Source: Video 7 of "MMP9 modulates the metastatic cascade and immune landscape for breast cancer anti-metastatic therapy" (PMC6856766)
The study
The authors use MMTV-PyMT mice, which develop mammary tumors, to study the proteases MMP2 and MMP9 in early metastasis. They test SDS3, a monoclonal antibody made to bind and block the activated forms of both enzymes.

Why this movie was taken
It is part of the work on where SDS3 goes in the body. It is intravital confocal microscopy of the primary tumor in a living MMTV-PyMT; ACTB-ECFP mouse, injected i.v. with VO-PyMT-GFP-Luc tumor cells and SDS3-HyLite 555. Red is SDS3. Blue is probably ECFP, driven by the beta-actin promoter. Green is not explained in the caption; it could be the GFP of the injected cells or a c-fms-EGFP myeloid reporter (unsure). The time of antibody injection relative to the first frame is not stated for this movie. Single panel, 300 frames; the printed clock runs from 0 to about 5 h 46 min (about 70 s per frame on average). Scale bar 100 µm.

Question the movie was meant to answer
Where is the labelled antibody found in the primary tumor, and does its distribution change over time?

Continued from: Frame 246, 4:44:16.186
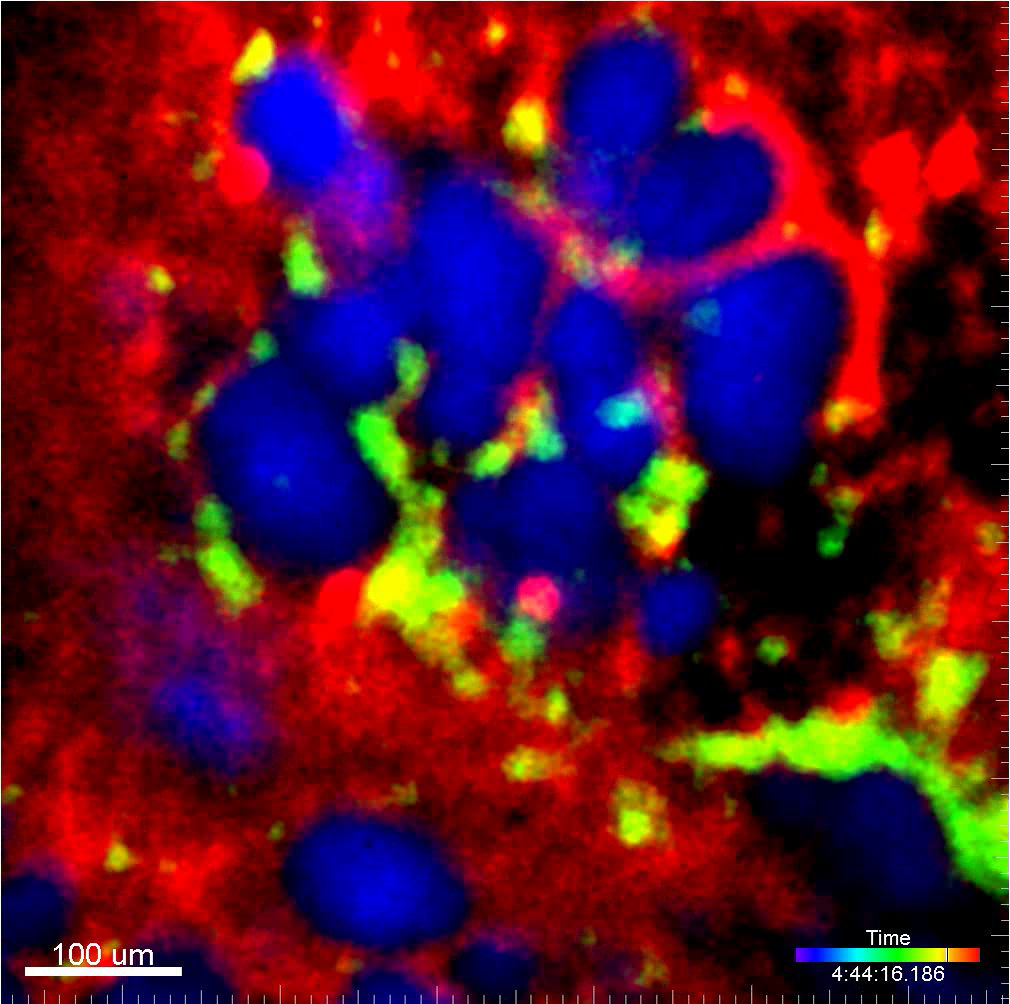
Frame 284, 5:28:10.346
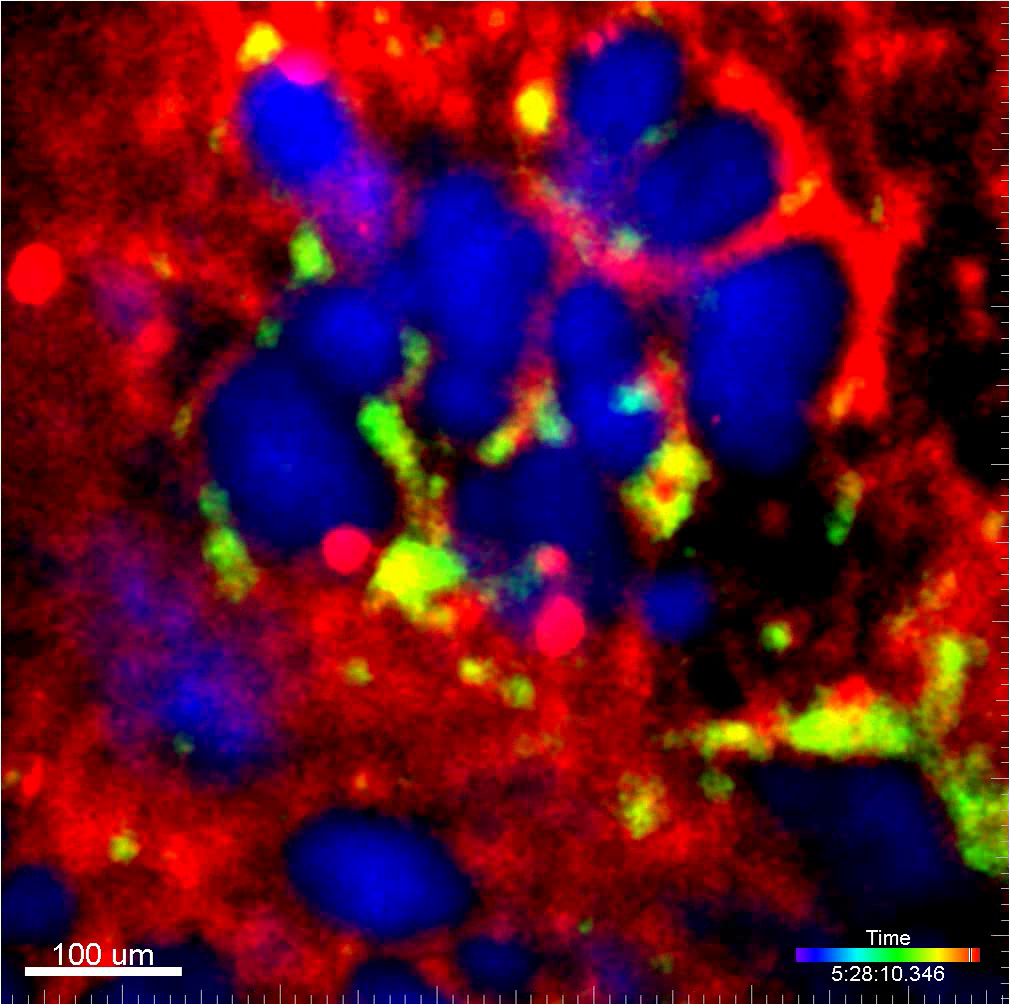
The SDS3-laden bodies now split into lingering and roaming behaviour, as expected of leukocytes that alternate between adhesion and crawling. The body beside the large GFP-positive group stays, round and close to the lobule's edge, more than an hour after arriving. Another has moved about 30 µm off its GFP-positive cell by 4:47. It then barely moves, below about 2 µm/min, over the lobule's margin, where it appears only about 20 µm wide, perhaps because it lies deeper. Adhesion to the lobule's edge or matrix therefore explains its stay better than a hold on the GFP-positive cell.

By contrast, a body clear at the tip of a different GFP-positive group by 4:54 travels past the small lobule at about 2–7 µm/min, with one faster run, and ends just below the second lingering body. Another, probably the one that shuttled around the upper lobule, crosses open stroma at up to about 10 µm/min, then stalls around 5:21. At roughly 30–35 µm they look large for single leukocytes, though display saturation may enlarge them.

SDS3 haze persists in the stroma without thickening further below the lobules, the vessel stays filled and the lobules' bulk stays negative, so antibody remains mainly stromal.

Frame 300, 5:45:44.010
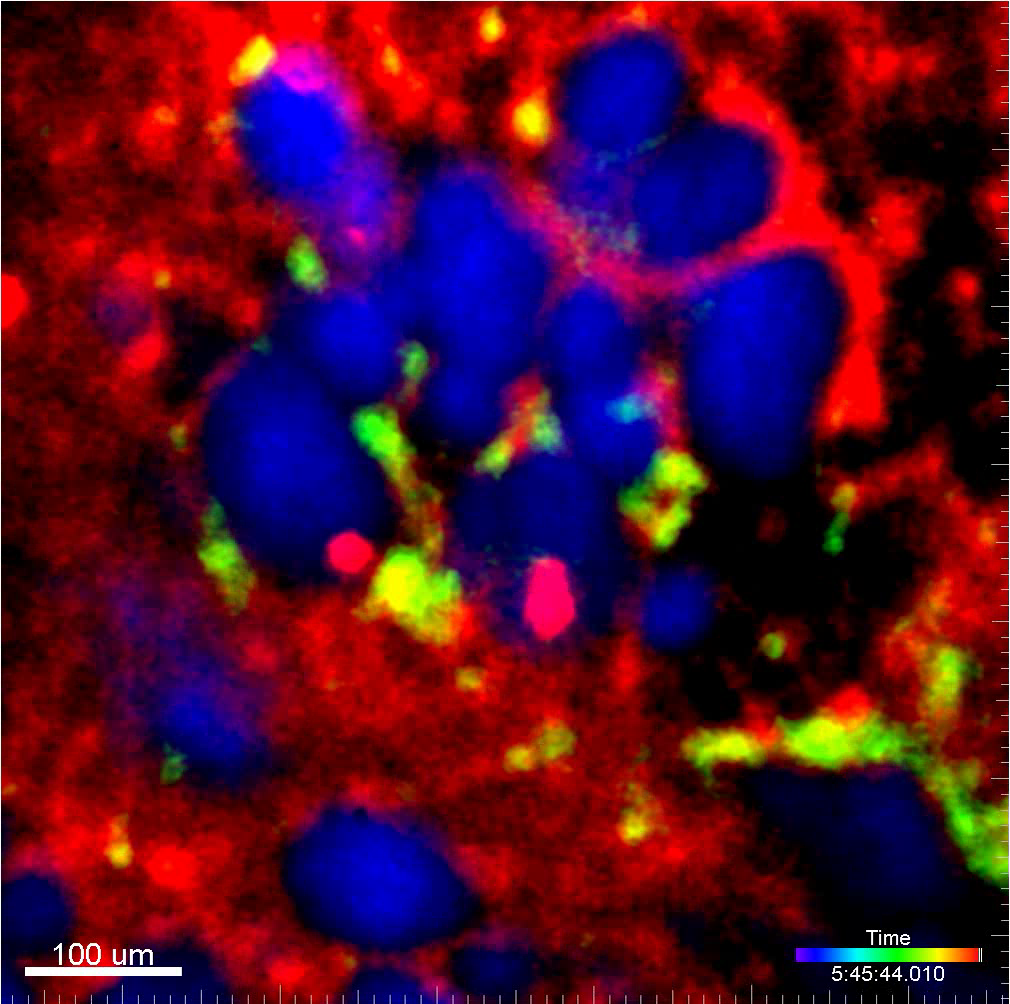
Two SDS3-laden bodies at the central lobule's margin are now clustering, as leukocytes do when they adhere at a shared site. The arriving body closes on the smaller lingering one and touches it by about 5:34. By 5:40 they form a single oval, roughly 30 by 50 µm, which persists. Adhesion, engulfment, fusion or overlap in depth could each produce this, since smoothing hides any boundary. The GFP-positive signal beside them has almost gone by 5:30 while the bodies stay, so nothing shows that a GFP-positive cell holds them.

The body beside the large GFP-positive group remains in place, whereas the one in open stroma creeps to the edge of the field and stalls.

The vessel stays filled, stromal haze persists and the lobules' bulk stays negative. Over the movie, SDS3 therefore goes from blood to stroma and mobile, probably leukocytic bodies, with little visible entry into carcinoma nests. Without a control antibody, leakage and uptake cannot be separated from binding to active MMPs.

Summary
The tumor is organised as packed ECFP-positive lobules, probably carcinoma nests, within stroma that holds vessels and GFP-positive cells. SDS3 reaches this tissue through the blood. It is undetectable until 12 min and by 14 min fills a forked vessel around the lobules, as after an i.v. bolus. Antibody gathers locally among GFP-positive cells from about 0:52, probably by leakage, and spreads through the stroma from about 2:30. Below the lobules it rises steeply around 3:48–4:04, partly during a focal or detection change, then levels off from about 4:07. The vessel stays filled to 5:46, so this plateau is not explained by an empty blood supply. Most of each lobule remains negative.

From 1:34, and more intensely from about 2:06, SDS3-positive bodies move through the tissue. They crawl, reverse and pause at up to about 12 µm/min, which suits leukocytes. Two slip off the same lobule and take the same route past a small GFP-positive cell. One later stays beside a large GFP-positive group from 4:19, and two others merge or overlap at a lobule's margin by 5:40. The GFP-positive groups mostly hold position, suggesting resident stromal cells; their changes in size and brightness are probably largely focal or detection effects.

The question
The movie answers the question clearly for distribution and only partly for mechanism. SDS3 moves from undetectable (0:00–0:12) to vessels and one local stromal region (1:26), then to widespread stroma and mobile bodies (3:39, 4:44), a pattern that persists at 5:46. It overlaps some GFP-positive cells but shows little entry into the lobules. Faint signal over a few lobules could lie above or below them. In the study's companion tumor movie 24 h after injection, SDS3 likewise lies mainly between the lobules, as small bodies. The movie cannot show whether SDS3 stays in stroma by binding active MMP2 or MMP9, by uptake into phagocytes or by passive leakage, because it has no control antibody or activity reporter. Focal and detection changes also limit brightness comparisons.

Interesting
1. The lobules exclude SDS3 for hours while adjacent stroma fills. Basement membrane, tight cell packing or a lack of accessible active MMPs could cause this; the large size of whole antibodies is known to limit tissue penetration [PMC9800720]. I am fairly sure of the exclusion, but not its cause. Co-inject isotype IgG and small and large dextrans, then stain sections for laminin and test MMP activity in situ.

2. SDS3-laden bodies crawl, then linger beside GFP-positive cells or at lobule edges. They may be leukocytes carrying antibody. In the open they carry almost no GFP signal, which argues against GFP-positive injected tumor cells. I am moderately confident that they are cells, less so about contact. Their 30–50 µm size suggests clusters, blurring or display saturation, since some swell severalfold within minutes and most SDS3-positive bodies in another companion tumor movie are about 6–15 µm wide. Image at higher resolution with Ly6G, F4/80 and lysosome labels, and compare Fc-silent SDS3.

3. Stroma beside the small lobule stays largely SDS3-poor from 3:39 to the end, while nearby stroma fills. This could be poor perfusion, fat or unlabelled dense tissue. I am confident of the unevenness but unsure of the cause. Map perfusion with lectin, then stain the same region for adipocytes, collagen and tumor cells.

